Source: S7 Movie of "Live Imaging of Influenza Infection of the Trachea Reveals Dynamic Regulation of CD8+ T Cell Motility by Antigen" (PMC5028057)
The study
The authors image the surgically exposed trachea of living, anaesthetised, ventilated mice by multiphoton microscopy, and measure how virus-specific CD8+ T cells move in the infected tissue on different days after infection.

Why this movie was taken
It is the day 14 example in a series covering days 6, 7, 8, 9, 10 and 14. C57BL/6 mice received spleen cells from OT-I GFP+ donors, whose CD8+ T cells recognise the ovalbumin peptide SIINFEKL, and were then infected intranasally with influenza X31-OVA-I, which carries that peptide. Green is GFP in the transferred OT-I T cells; no other colour is described for this movie. No blocking antibody is mentioned. It is a single panel, an extended-focus view of a 3D volume in a box with grid lines, seen from outside the trachea looking through. Scale bar 100 µm. The printed clock runs from 0 to about 38 min, with about 33 distinct frames; a colour bar labelled Time sits above it.

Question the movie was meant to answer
How do the CD8+ T cells in the trachea behave on day 14 after infection: do they move, how fast and how far?

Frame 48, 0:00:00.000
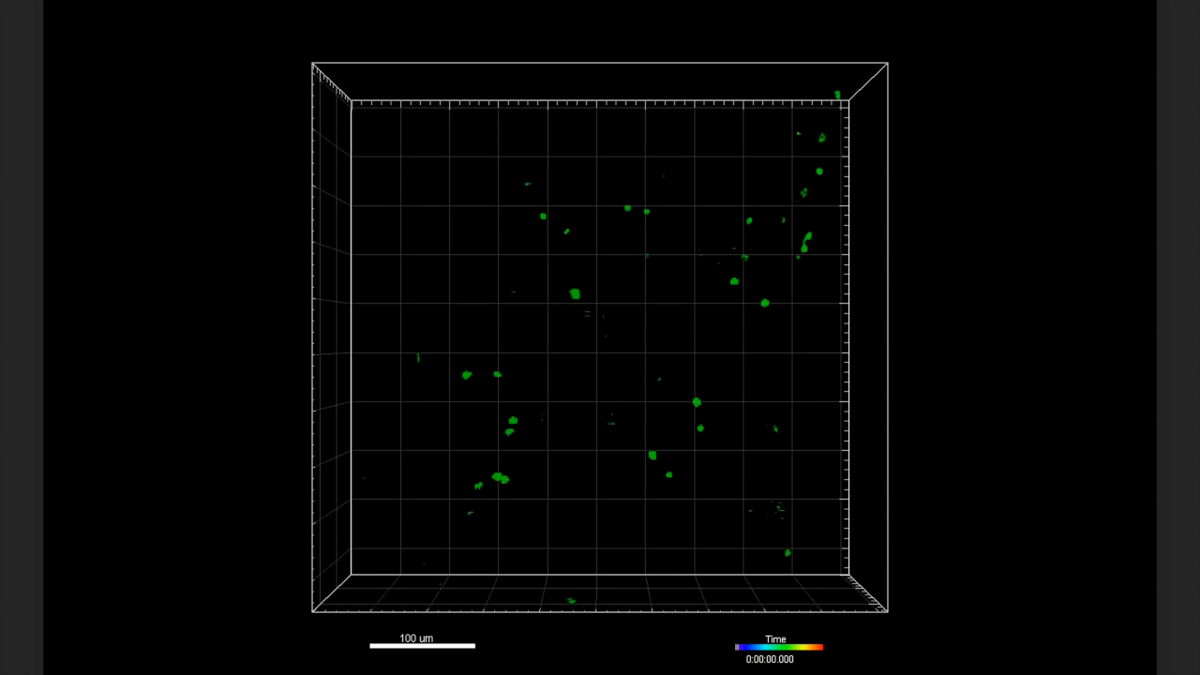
By day 14 the transferred OT-I CD8+ T cells are still in the tracheal wall, but thinly spread: roughly thirty GFP+ cells lie across a field nearly half a millimetre wide, mostly as single cells with a few touching pairs. In the lymph nodes, OT-I cells are primed when dendritic cells present SIINFEKL on MHC class I. They then multiply and travel by blood to the airway, where they crawl by actin-driven amoeboid motion through epithelium and underlying matrix, scanning cell surfaces and killing those that display the peptide. In other work on influenza in mice, infectious virus is usually cleared by about day 10, after which most effectors die or leave and some persist as tissue-resident memory cells. So this sparse population is probably post-clearance, though one field cannot show that numbers have fallen.

Most cells are compact and about 10 µm across or less, with few obvious elongated bodies, which would fit slow or paused cells; shape in one frame does not establish speed. Only GFP is visible, so epithelium, vessels, antigen-bearing cells and the host's own T cells are hidden. The coming frames test whether these cells patrol, wander locally or stay put once antigen is presumably scarce.

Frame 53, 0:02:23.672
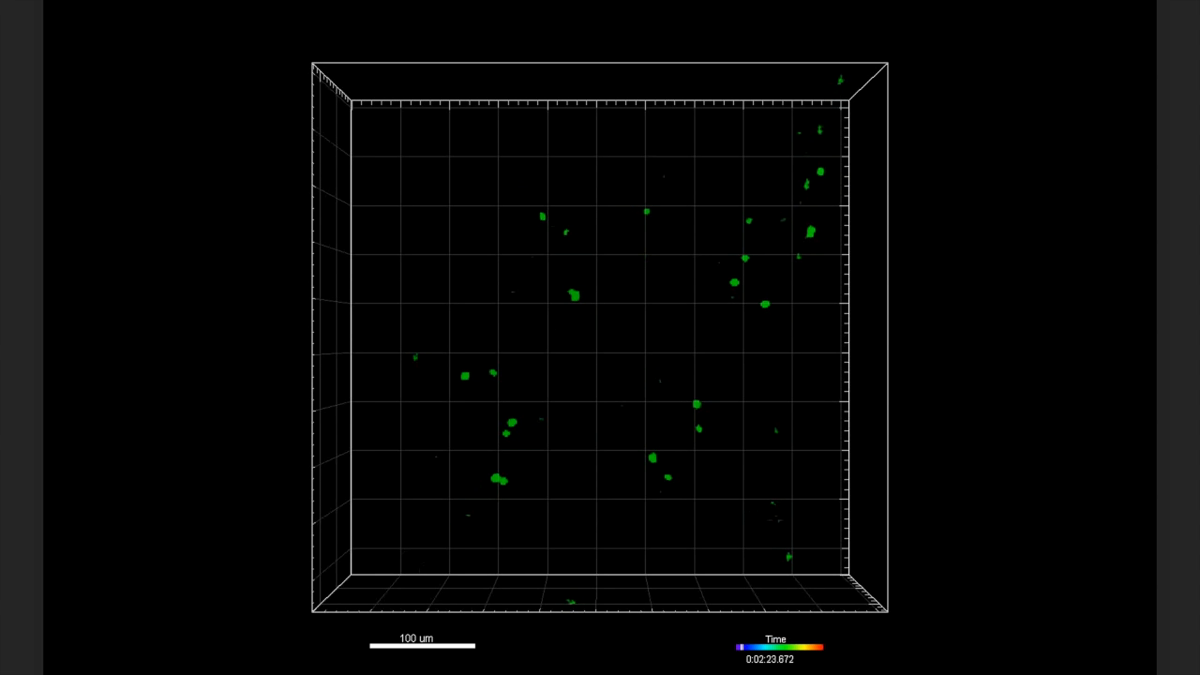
Most OT-I cells hold their ground over these 2.4 minutes: many central cells and close neighbours shift only about 1–4 µm, partly in a common direction that suggests tissue drift. These cells are probably held by adhesion or simply pausing. Holding still is not inactivity, since one large GFP+ body near the centre changes outline without leaving its place, as expected if actin keeps pushing out and withdrawing protrusions (or if two overlapping cells shift).

A minority crawls. Near one edge of the field, several cells advance roughly 7–14 µm, about 3–6 µm/min, mostly the same way. Among them, the two-lobed body I may have counted as a touching pair becomes one elongated shape and then compacts toward its front, which fits a single cell retracting its rear by myosin contraction, although two cells overlapping in projection remains possible.

A few small cells fade out while another becomes fuller, probably by moving in depth or crossing the display threshold; nothing here shows death.

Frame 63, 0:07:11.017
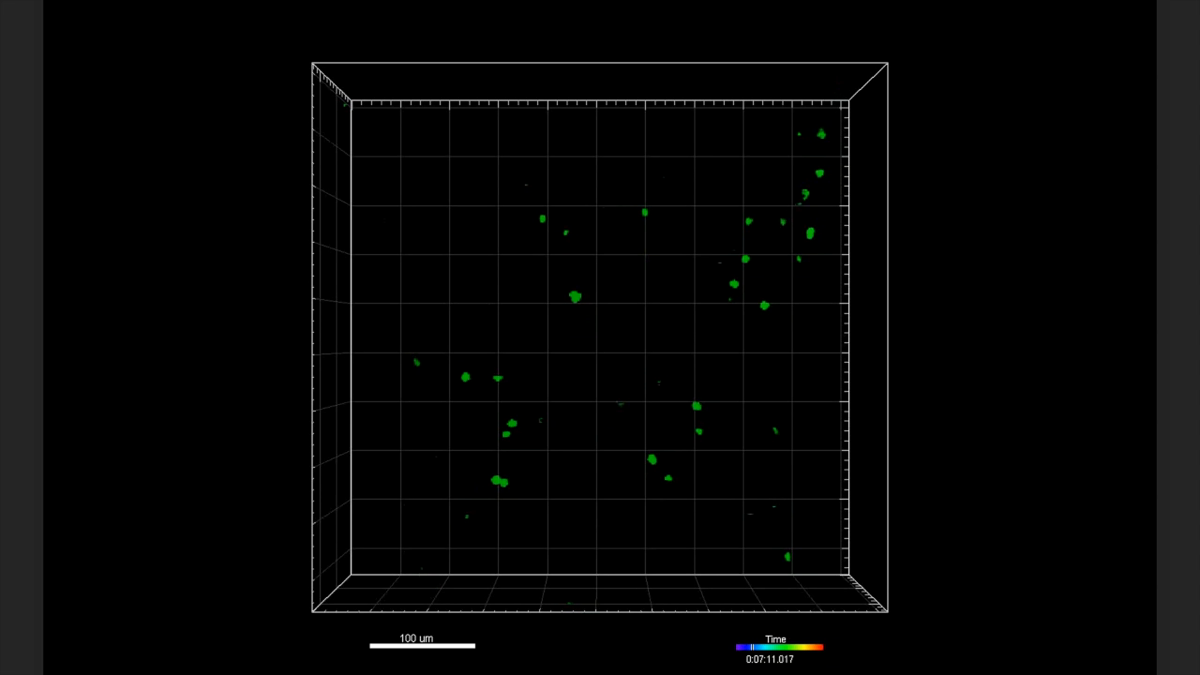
The OT-I cells mostly stay where they are for another 4.8 minutes, and those that move do so in short bouts. Central cells end within about 1–3 µm of where they began, so anchorage or long pausing now looks more likely than a brief halt. The touching pair also stays together, but one label cannot tell contact from overlap.

The largest cell near the edge first carries its advance on by roughly 9 µm, stretched out, then shortens and comes back, ending almost where the interval began: probing without net travel, probably as actin pushes out one side and myosin later retracts it. The two smaller edge cells that had advanced beside it now retreat, one by about 9 µm, back to its starting place at under 2 µm/min, the other by about 4–5 µm. A cell left of centre jumps about 7 µm within roughly a minute, then flattens and stops.

The edge group's shared advance is therefore largely undone, which argues against sustained directed migration. One small cell there grows fuller in place, probably by moving in depth.

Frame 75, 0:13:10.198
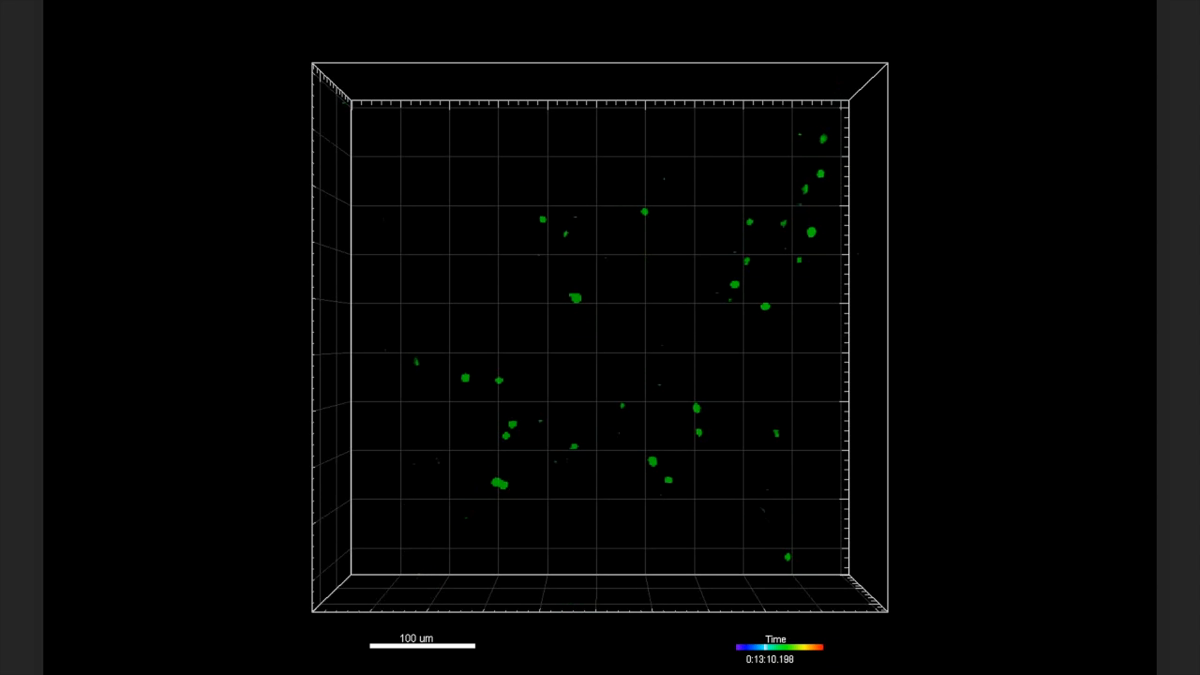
The OT-I cells remain almost arrested for another six minutes, apart from a few edge cells that keep probing. Most end within about 1–3 µm of their starting points, partly shifted the same way, so some of that is probably tissue drift. The touching pair and the central group have now kept their places for 13 minutes, which favours anchorage or prolonged pausing over brief stops between runs.

The large edge cell shuttles out about 8 µm and returns, rounding up by about 10.8 min as if protrusion were weakening. Two smaller edge cells step to and fro by 4–6 µm between time points, yet each nets only about 5 µm. Such repeated reversal fits protrusion and retraction around a held position. The large central body changes from a broad outline to one with a small side lobe without leaving.

A small GFP+ body appears in the lower central tissue within the last 72 seconds, over 50 µm from the nearest compact cell, too far for ordinary crawling. It probably rose from another depth or arrived in blood. Another nearby brightens, vanishes and returns at the same place, fitting movement in depth or threshold crossing.

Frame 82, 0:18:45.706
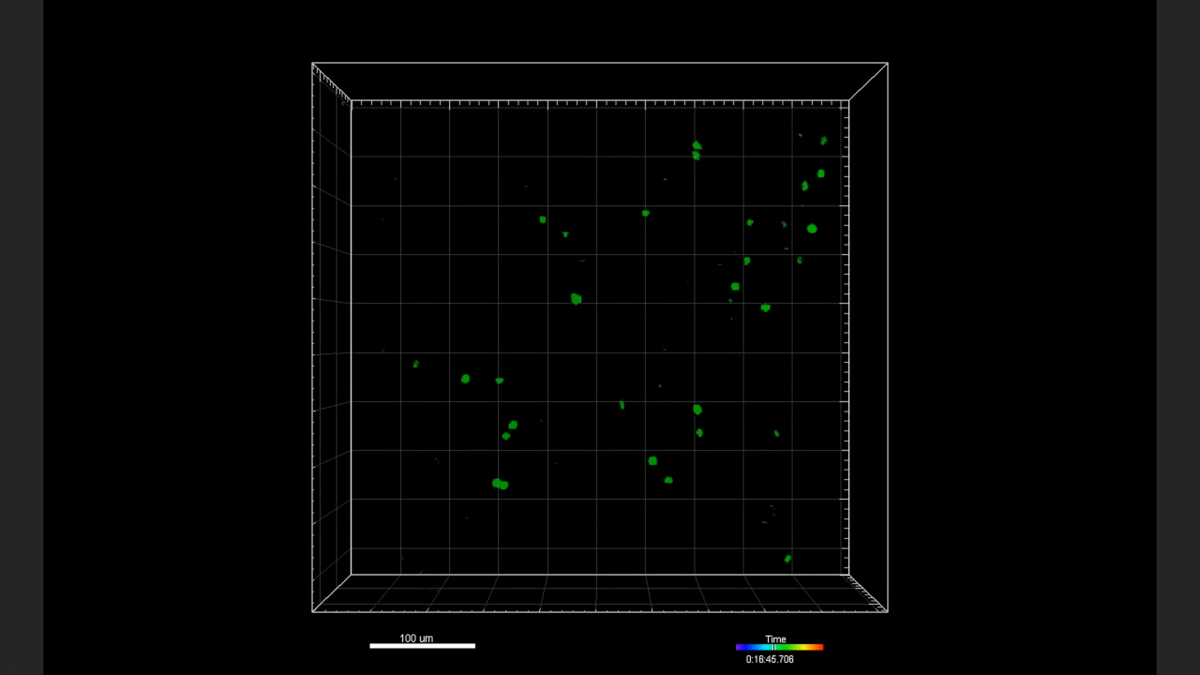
The resident OT-I cells remain almost arrested for another 3.6 minutes, while the most abrupt changes come from newcomers. Most residents, including the touching pair, finish within about 1–3 µm of their starting points, now close to 17 minutes in place. The large central cell pulls in its side lobe within the first 72 seconds and stays compact, probably through myosin contraction, and the large edge cell stays round, shifting only about 3 µm. The cell nearest the upper edge still probes, drawing back about 3 µm and then stepping about 7 µm the other way.

The recent arrival in the lower central tissue behaves differently. If it is the same cell, it moves about 25 µm in 72 seconds, roughly 20 µm/min, holds for the next 72 seconds, then is gone by 16.8 min. That is a fast step for crawling in tissue. Movement along a vessel is possible, but vessels are unlabelled.

A two-lobed GFP+ body, probably two cells, appears in formerly empty upper tissue after 15.6 min. It probably came from another depth or by blood; nothing shows division.

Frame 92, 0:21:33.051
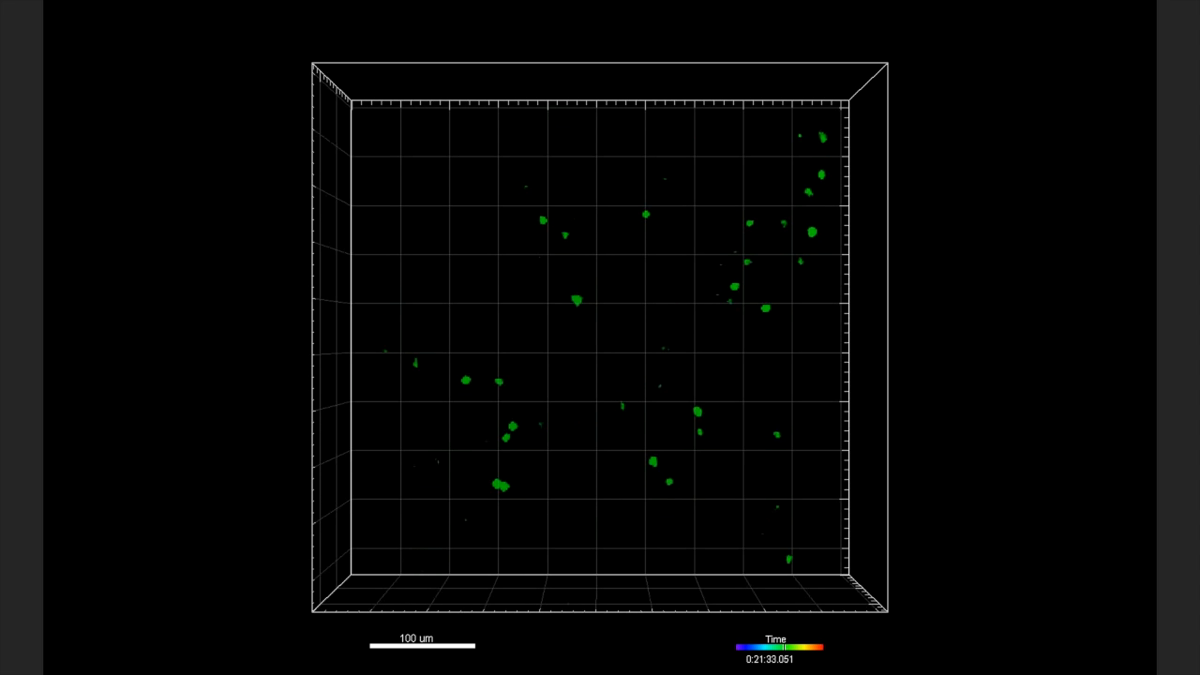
The resident OT-I cells remain anchored over another 4.8 minutes while a visitor leaves. Most cells, including the large central cell and the touching pair, end within about 1–3 µm of their starting points, now more than 21 minutes in place. Small common shifts again suggest tissue drift.

Some residents still probe. One small cell left of centre moves roughly 4 µm away and comes back. A neighbour of the round edge cell steps about 5 µm, retreats, then steps out again. These movements fit actin-driven protrusion and myosin retraction without release of adhesion. A faint lower-central cell, which came and went at the same place earlier, broadens and thins repeatedly; small depth changes near the display threshold explain that more simply than protrusion.

The two-lobed visitor in the upper tissue is gone by 17.96 min after showing in a single time point, so it did not settle. Passage through a vessel or between depths is more likely than ordinary crawling, and nothing shows death.

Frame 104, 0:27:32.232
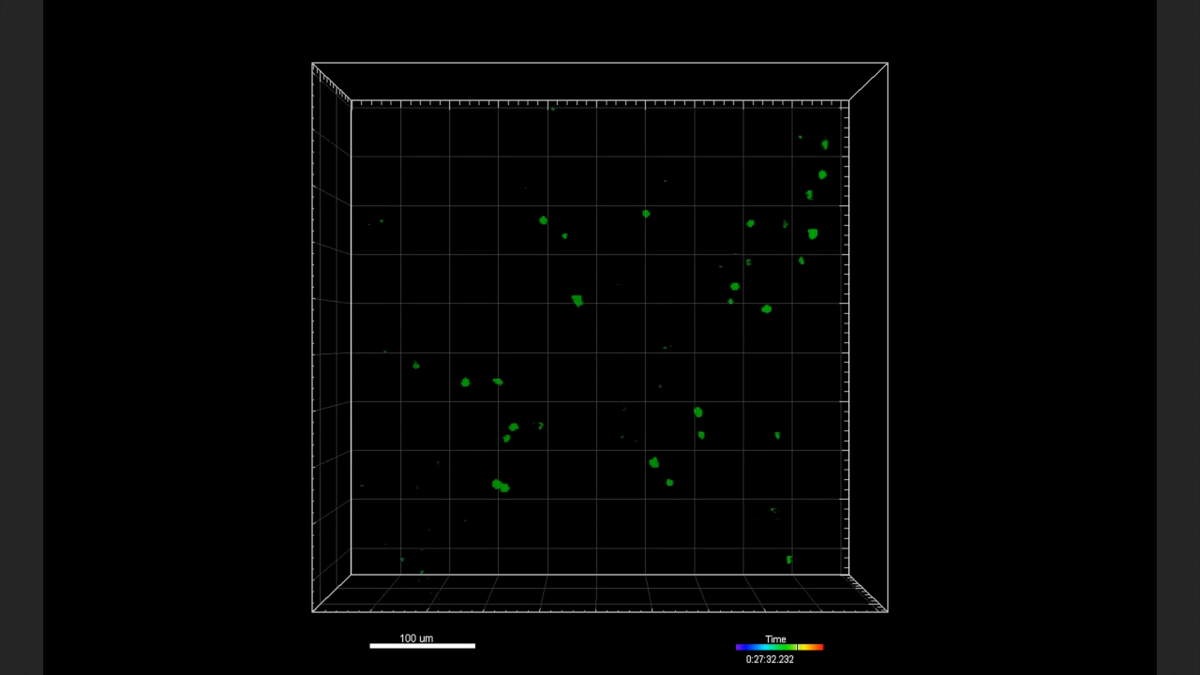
The OT-I cells remain anchored as residents for another six minutes, now more than 27 minutes in place, and no fast visitor crosses the field. Most, including the touching pair, end within about 1–3 µm of where they began, far too little for patrol. In other work, resident memory CD8+ T cells can be tethered to epithelium by CD103 binding E-cadherin, while CD49a binds collagen and may serve movement along the basement membrane as much as retention [PMC5879098]. CD103 is thus the simpler candidate for holding cells still, but neither molecule is labelled, and both tend to appear late in the response.

Two edge cells do move, but hesitantly. The cell nearest the upper edge advances about 5 µm, retreats, then advances again, netting roughly 7 µm at about 1 µm/min. The neighbour of the round edge cell gains about 8 µm over the first five minutes, then draws back 5 µm.

The large central cell shrinks in outline at 26.3 min and refills by 27.5 min without leaving. Two distant residents shrink or vanish and return at the same moments, so a slight shift of the tissue in depth explains this better than contraction of one cell. A small lower-central cell flickers and fades, while another to its left grows fuller on and off, probably for similar reasons.

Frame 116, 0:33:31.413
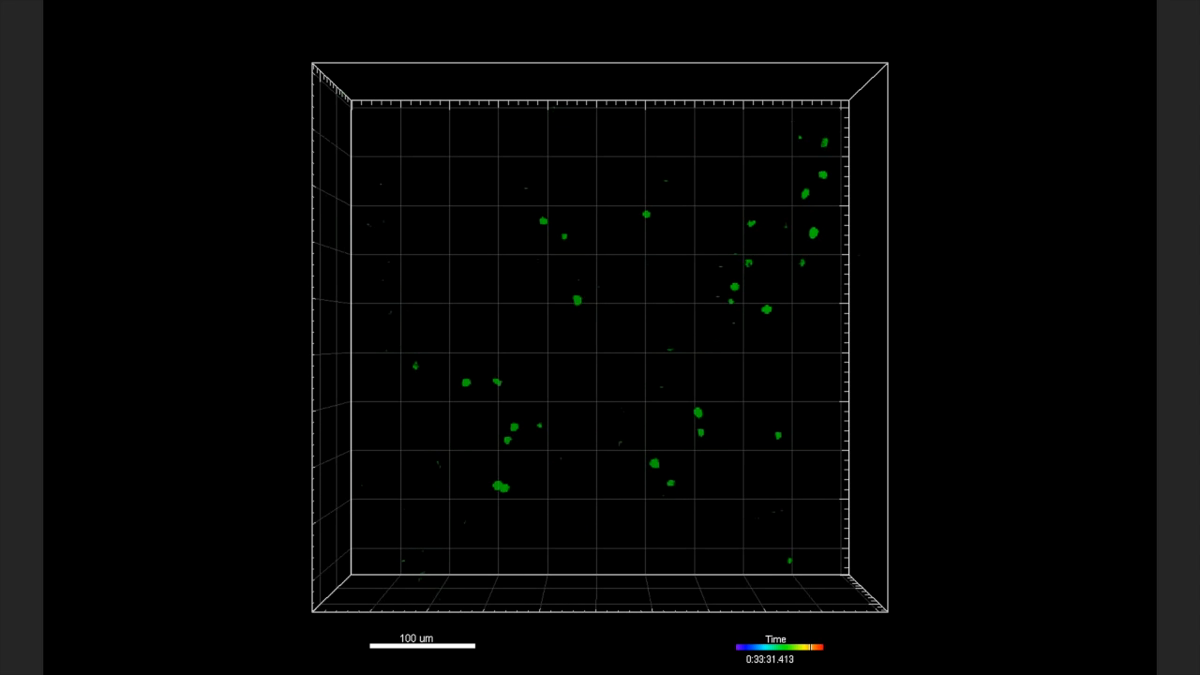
The resident OT-I cells stay anchored for another six minutes, most, including the touching pair, ending within about 1–3 µm of their starting points after more than 33 minutes. Two near the upper edge still probe: the cell nearest that edge, which had gained 7 µm, moves about 5 µm and comes back, so its advance has stalled. The neighbour of the round edge cell steps 5 µm, returns, then steps about 3–4 µm. This fits actin-driven protrusion without lasting release of adhesion.

The large central cell is broad until about 31 min and then narrows in place, but it does not do so alone. Several residents hundreds of micrometres apart grow fuller between 28.7 and 31 min and shrink by 33.5 min, and two faint bodies in the central tissue appear and fade over the same minutes. A small cell to their left does the reverse, vanishing and then returning. Fuller outlines at one depth with a loss at another suggest that the tissue itself shifted slightly in depth. Outline changes seen together across the field are therefore weak evidence that any single cell is remodelling its actin.

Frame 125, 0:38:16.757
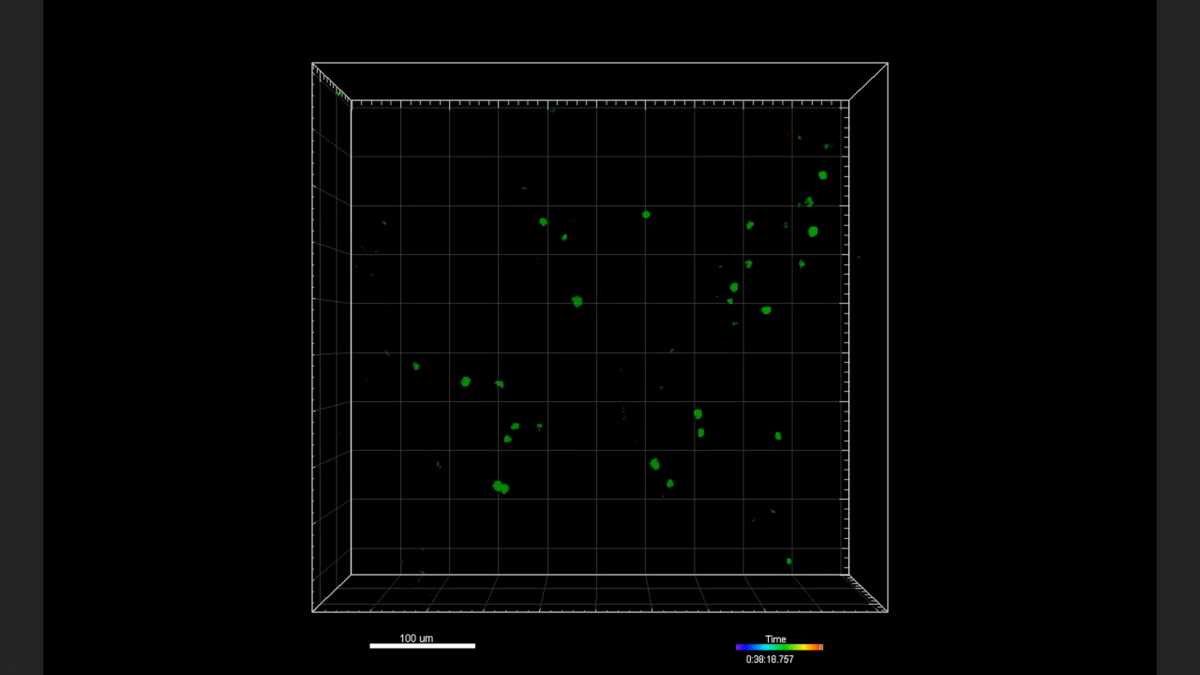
The OT-I cells finish as they have behaved throughout, mostly anchored. Nearly all, including the touching pair, move only about 1–2 µm in these 4.8 minutes. The neighbour of the round edge cell is the main exception: it steps out about 7 µm, comes back by 37.1 min, then steps out again. Its outline turns ragged, with a small GFP+ spot beside it, perhaps a thin protrusion; a shed fragment is possible. The large central cell shows a side lobe at 37.1 min and is fuller again at the end, but a resident about 165 µm away vanishes and returns at the same moments, so part of that change is probably the tissue moving in depth. The cell nearest the upper edge thins, refills and thins again while its neighbour stays full, on a partly different schedule, so a whole-field depth shift alone does not explain it.

Over 38 minutes, then, most day 14 cells stay put or probe locally, with brief steps and rare fast visitors. This fits resident cells held by adhesion after antigen declines, but neither antigen nor adhesion molecules are visible, and one field cannot establish the typical speed.

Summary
OT-I CD8+ T cells, primed against SIINFEKL, reach the infected airway by blood and crawl through it by actin-driven protrusion and myosin-driven retraction, pausing when adhesion or T cell receptor signalling holds them. On day 14, about thirty GFP+ cells lie thinly spread at 0 min. A few are gone by 3.6 min, while some twenty-six stay recognisable to 38 min. Most shift about 4–11 µm in all, mostly the same way, so tissue drift explains much of this, and the cells largely keep their positions relative to each other. Four edge cells step 8–14 µm in the first 2.4 min; one reaches the limit of the field and is lost, and the others then reverse and probe back and forth. The large central cell changes outline in place. Around 13 min a small GFP+ body appears, apparently jumps about 25 µm by 14.4 min, holds, and is gone by 16.8 min. A two-lobed body appears only at 16.8 min.

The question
The movie answers largely for this field. Most OT-I cells barely move: once shared drift is removed, 22 of 26 followed cells average about 1 µm/min or less (median 0.6, part of it outline jitter), and the median net shift in 38 min is only about 2.5 µm. A minority, mainly near one edge, steps at up to about 5–7 µm/min throughout, but reverses, so two of them average 2.5–3.4 µm/min yet end within about 10 µm of where they began. Fast visitors are rare, and sampling every 72 seconds makes their tracks uncertain. Single fields of similar size from days 8 and 10 of the same series hold several times more cells, and the day 8 cells shift more per step, which fits a thinner and quieter population by day 14, though one field per day cannot prove it. In infected mouse lung, CD8+ T cells also become fewer and slower by day 14, but still average about 8 µm/min [PMC3606384], so arrest this strong is not general.

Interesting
1. Arrested cells may remodel in place. The central cell's early lobes could reflect actin probing while CD103 tethers it or residual antigen gives a stop signal. From about 26 min its outline grows and shrinks together with distant cells, so tissue moving in depth explains much of the later change. Full depth stacks with a collagen reference would separate these; blocking each integrin or MHC class I, with calcium imaging, would test the cause. CD49a may support movement rather than holding [PMC5879098], so blocking it could reduce the stepping instead.

2. Transient cells differ from residents. The visitor at 16.8 min, and perhaps the one that jumped 25 µm, may be circulating cells passing through vessels. I am unsure, because depth changes could mimic this. Labelling vessels, injecting anti-CD8 intravenously and imaging every few seconds would test it.

3. Stepping persists in one edge cluster, beside neighbours that stay still. This could reflect a local chemokine source, residual antigen or different matrix, but with only a few cells chance is possible, so confidence is low. Imaging collagen and a viral antigen reporter across many fields, with drift correction, would test it.

